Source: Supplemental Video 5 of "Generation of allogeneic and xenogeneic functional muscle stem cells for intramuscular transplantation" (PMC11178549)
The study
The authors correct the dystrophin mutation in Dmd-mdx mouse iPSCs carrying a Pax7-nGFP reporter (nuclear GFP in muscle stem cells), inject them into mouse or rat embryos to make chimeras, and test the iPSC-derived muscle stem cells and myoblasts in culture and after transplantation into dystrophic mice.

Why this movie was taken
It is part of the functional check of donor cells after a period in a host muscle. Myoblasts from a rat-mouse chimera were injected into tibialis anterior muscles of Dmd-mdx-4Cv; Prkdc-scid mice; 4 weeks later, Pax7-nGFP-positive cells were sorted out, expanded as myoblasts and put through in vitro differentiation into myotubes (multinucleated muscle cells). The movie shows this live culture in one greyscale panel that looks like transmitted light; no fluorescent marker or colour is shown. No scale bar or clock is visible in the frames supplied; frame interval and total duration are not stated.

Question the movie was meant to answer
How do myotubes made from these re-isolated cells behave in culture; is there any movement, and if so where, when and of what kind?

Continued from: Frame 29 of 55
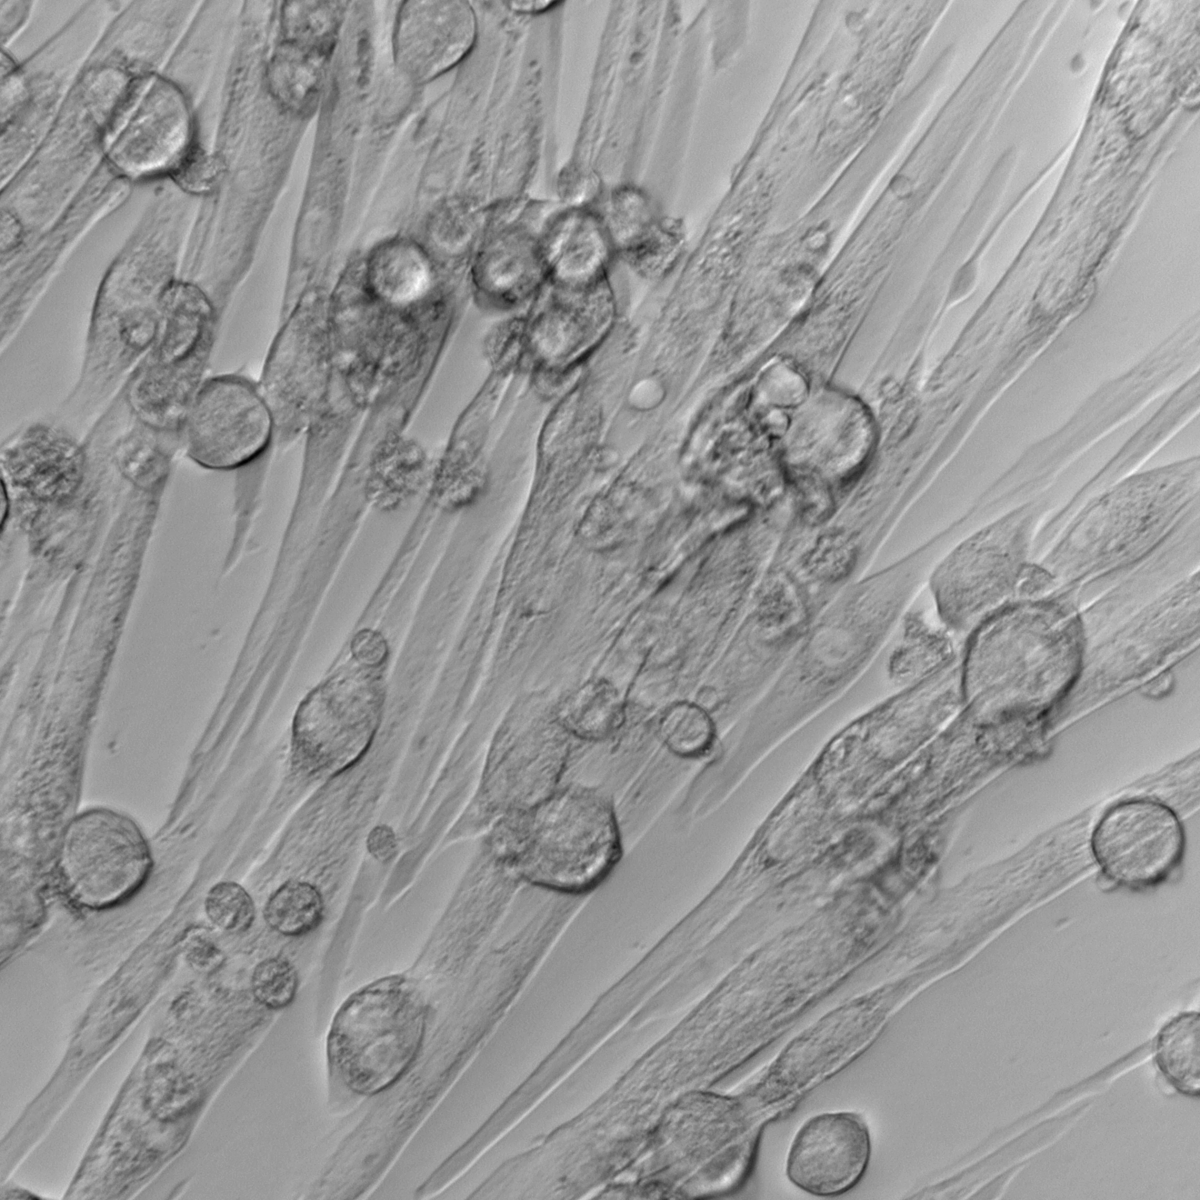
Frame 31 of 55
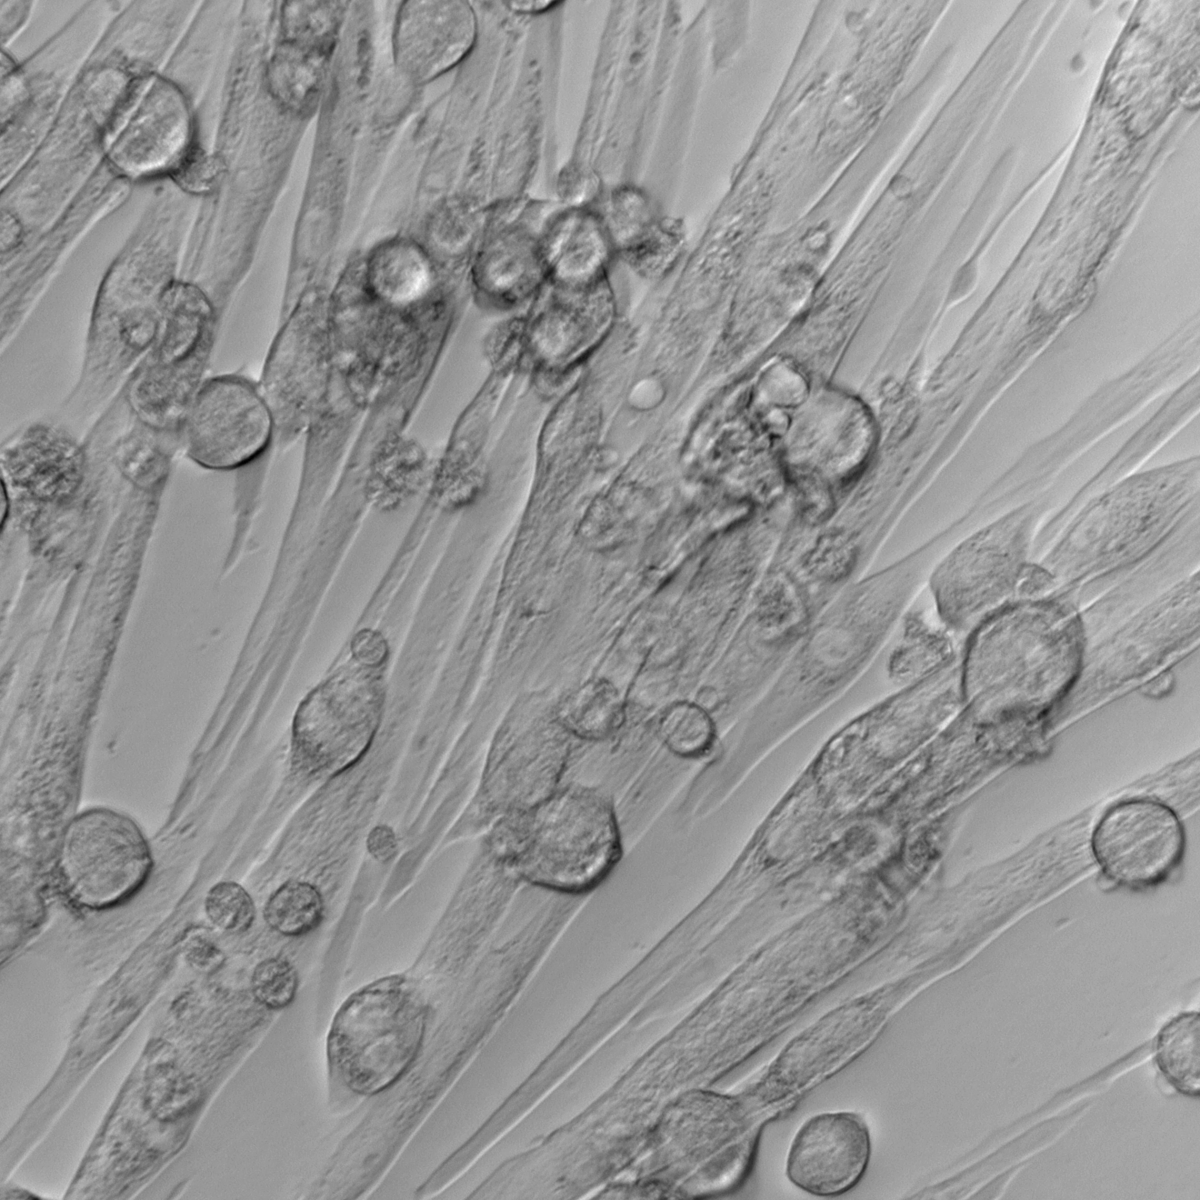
The central, debris-laden myotube is relaxed at frame 30 and clearly shortened at frame 31, its crumpled material and strand carried toward the large round body, which itself shifts a little the same way. The tube stretch beyond that body moves back toward it in the same frame, so the segment again shortens from both sides. The stroke reaches farther than at frames 27 and 29, most simply because the exposure is nearing the peak again.

The broad neighbour has recoiled: after its twitch at frame 29 its granular patch returns toward the biggest round body and is dark and crisp at frames 30 and 31. The third tube, beyond the round-cell cluster, is fully shortened at frame 30 and relaxed at frame 31. Each tube thus runs through its cycle at its own time, as separate pacing of separate syncytia would produce.

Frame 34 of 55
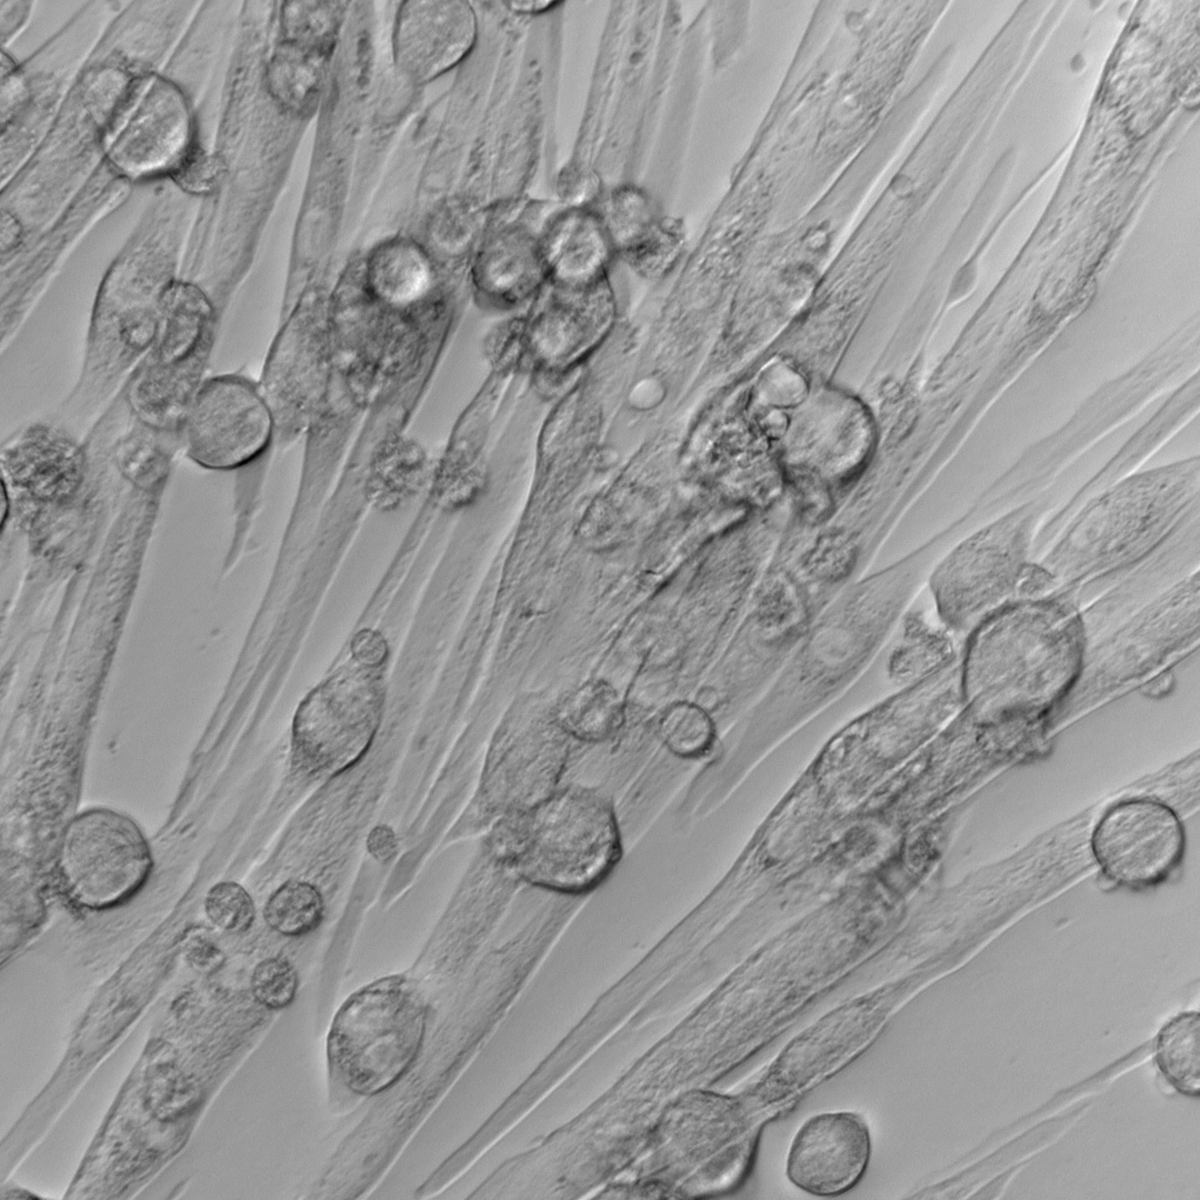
The broad and central myotubes twitch in turn. At frame 32 the broad tube shortens strongly, its granular patch pulled away from the biggest round body, while the central tube is relaxed. At frame 33 the broad tube has recoiled and the central, debris-laden tube is shortened; at frame 34 both are relaxed. The third tube, beyond the round-cell cluster, is partly shortened at frame 33 as well.

The central tube's lengthwise streaks move with its crumpled material and strand, so the cytoplasm itself is being displaced rather than only the debris on top. Movement is largest around the strand and falls off toward the far end: one small round body there rides along slightly, while the next barely moves. A graded displacement of this kind is what one shortening segment does to a tube anchored elsewhere. The broad tube's last strokes fell at frames 29 and 32, so it still runs more slowly than the central one.

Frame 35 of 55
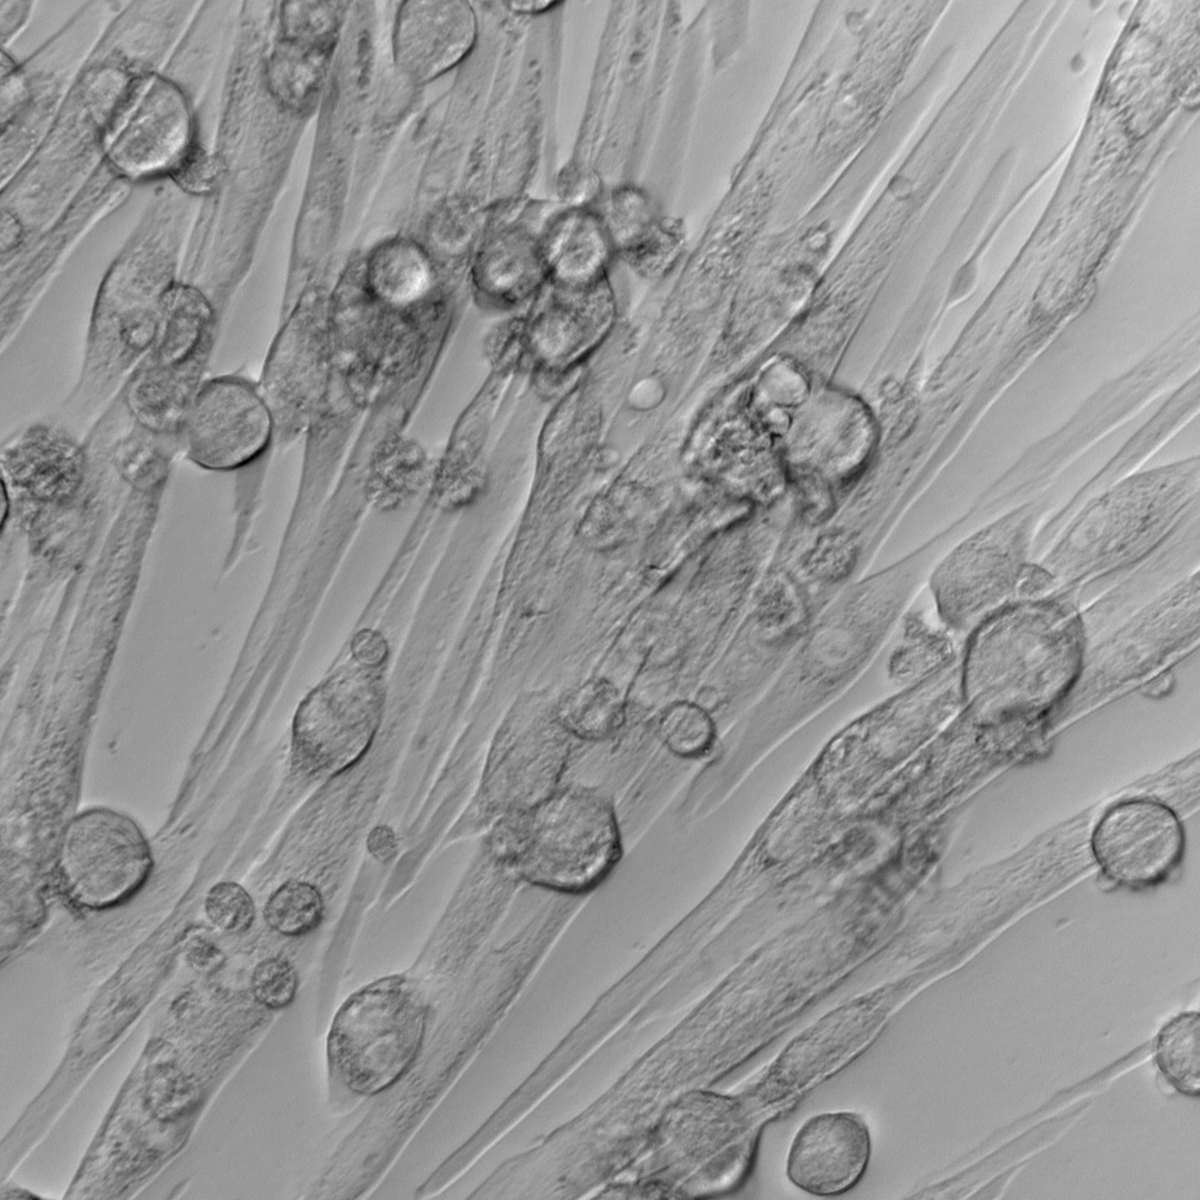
All three myotubes are shortened in this one frame. The central, debris-laden tube makes one of its larger strokes, carrying the crumpled material and strand toward the large round body by about 5% of that body's diameter and moving the body slightly too, while the tube stretch beyond it closes in from the other side. The broad neighbour's granular patch is displaced away from its biggest round body and blurred, so it is probably caught partway through a twitch. The third tube, beyond the round-cell cluster, is fully shortened.

The coincidence need not mean coupling. The tubes have beaten at different intervals so far, and three independent rhythms will sometimes meet. A shared trigger would have kept them together. The simplest account remains separate spontaneous activation of each syncytium.

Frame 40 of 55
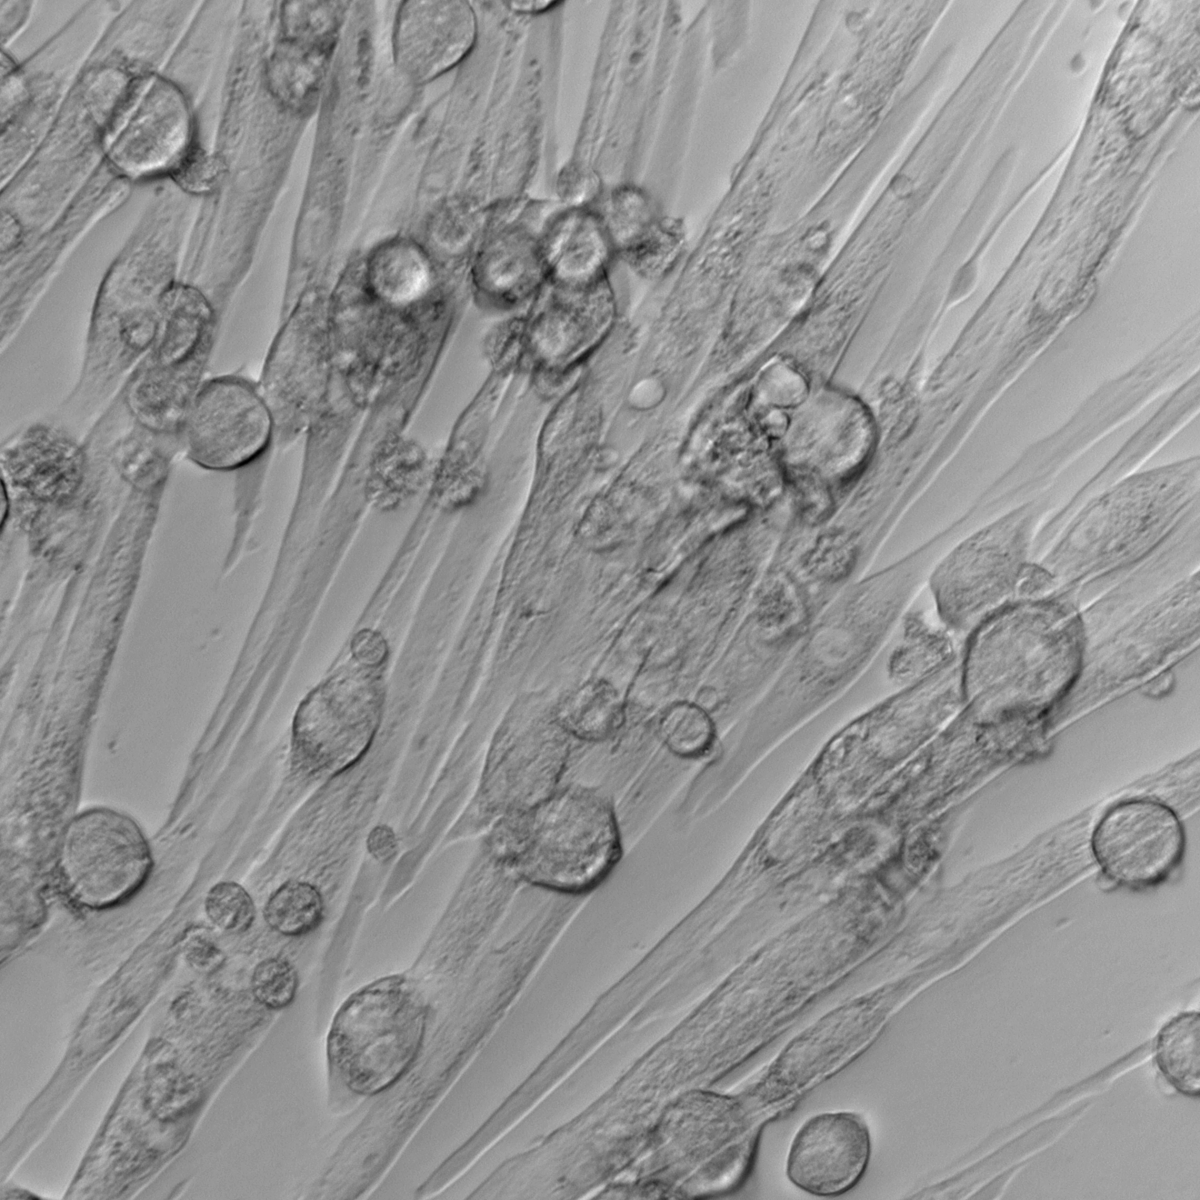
The myotubes keep their separate beats. The central, debris-laden tube is relaxed at frame 36, shortened at frame 37 and relaxed at frame 38. At frames 39 and 40 it sits near the middle of its travel, strongly blurred at frame 39, so its cycle has probably slipped against the sampling once more. The large round body moves out with the stroke at frame 37 and back by frame 38, the recoil expected of a complete twitch.

The broad neighbour finishes its twitch at frame 36, rests, and fires again strongly at frame 39, its granular patch pulled away from the biggest round body and back by frame 40. The third tube, beyond the round-cell cluster, is partly shortened at frame 38 and fully at frame 40.

The softening at frame 39 in two tubes is thus two different events: mid-stroke movement in the central one and a near-peak twitch in the broad one. Debris stirred by fluid would not repeat these directions and return points.

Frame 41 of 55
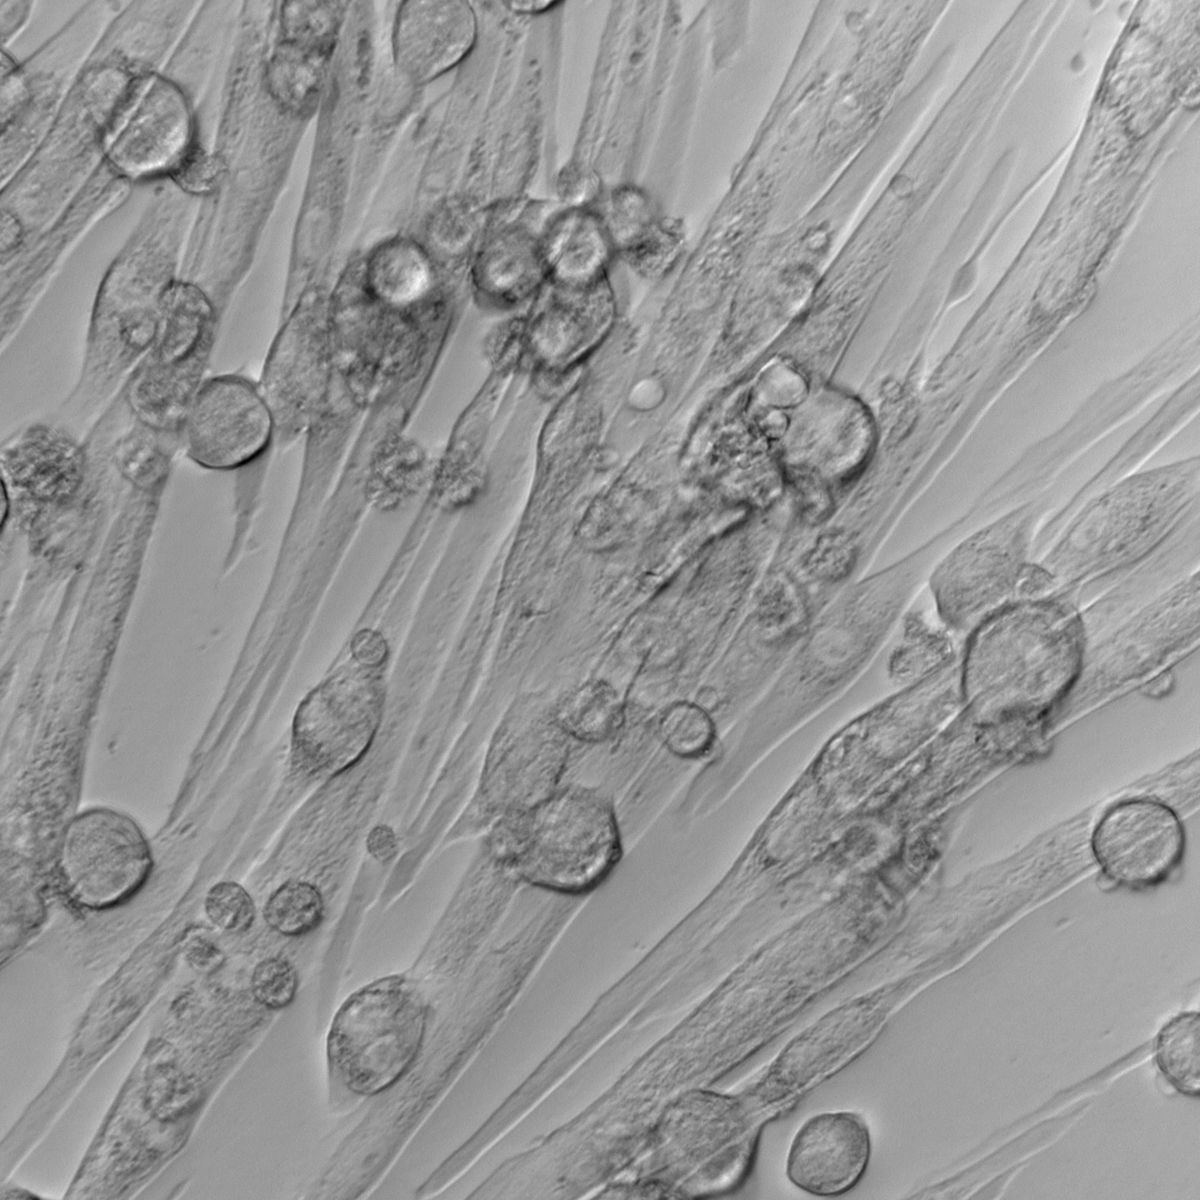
The central, debris-laden myotube finishes relaxing over this step: its crumpled material and strand move back along the tube, away from the large round body, to their most extended position so far. The third tube, beyond the round-cell cluster, recoils too, having been fully shortened at frame 40. The broad neighbour is close to rest in both frames, its granular patch settling slightly closer to the biggest round body.

All three tubes are therefore between beats at frame 41, which shows what relaxed looks like: tubes extended, surface detail sharp, attachments held. Re-extension past the usual resting position could be slight elastic overshoot or a little less resting tension, but the difference is small.

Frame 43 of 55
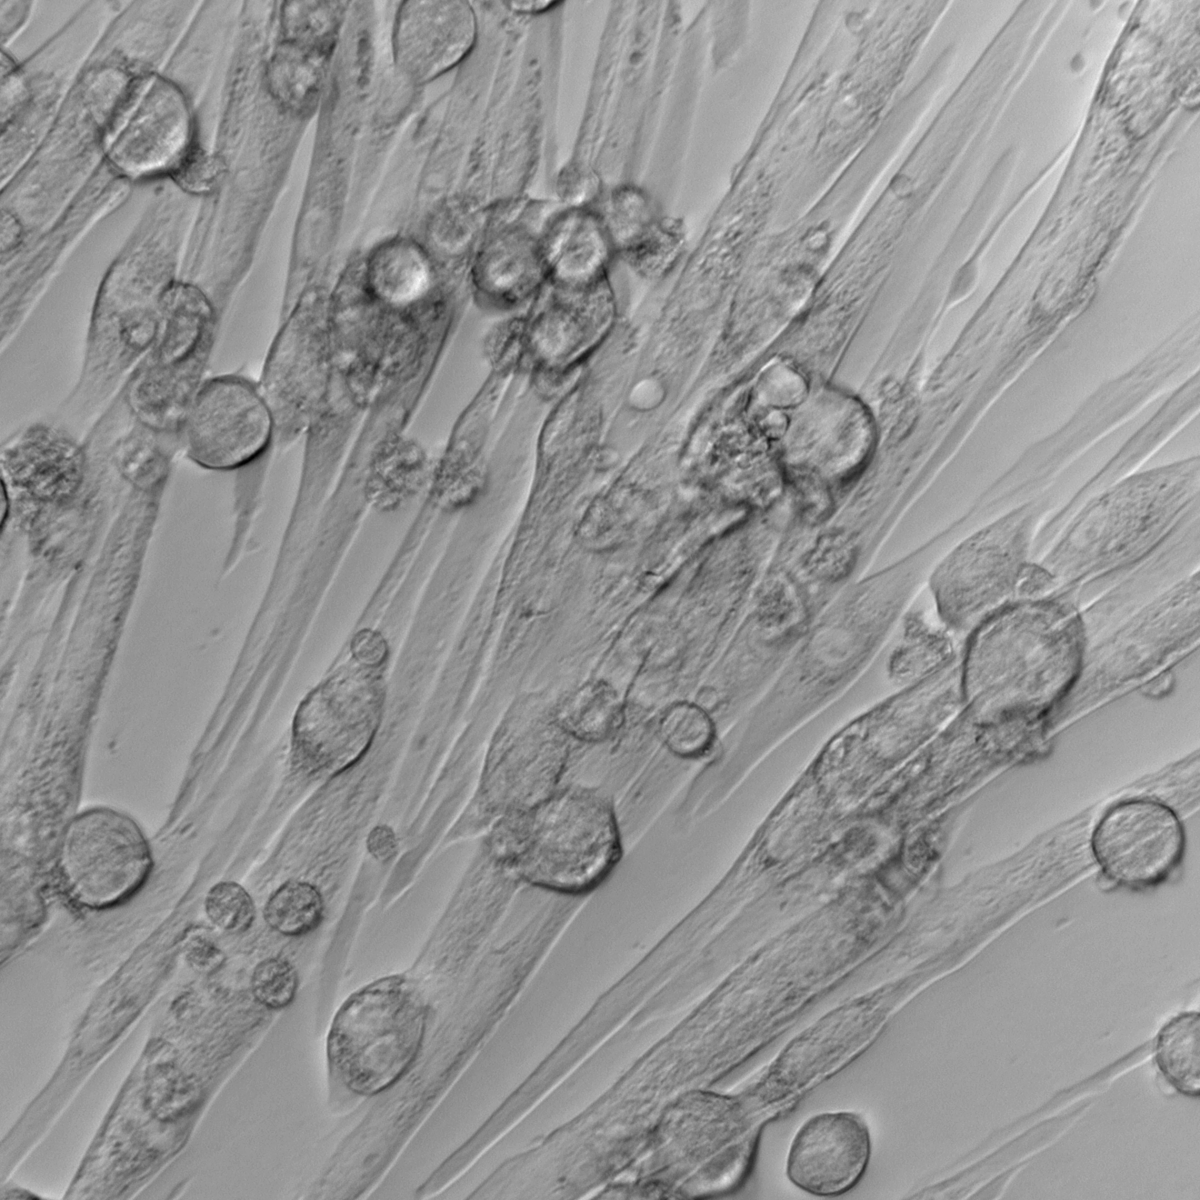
The central and broad myotubes twitch together at frame 42 and relax at frame 43. In the central, debris-laden tube the crumpled material, strand and streaked cytoplasm move toward the large round body, somewhat more sideways than in earlier strokes and with some blur, then return to the frame 41 position. In the broad neighbour the granular patch is pulled strongly away from the biggest round body, with the tube farther along closing in from the other side, and comes most of the way back one frame later.

The full return in one frame is an elastic recoil, as expected when crossbridges release. The third tube, beyond the round-cell cluster, is only slightly shortened in both frames, probably sampled on either side of a peak. The shared timing of the first two is again a meeting of rhythms with different intervals, so it is not good evidence for electrical contact between them.

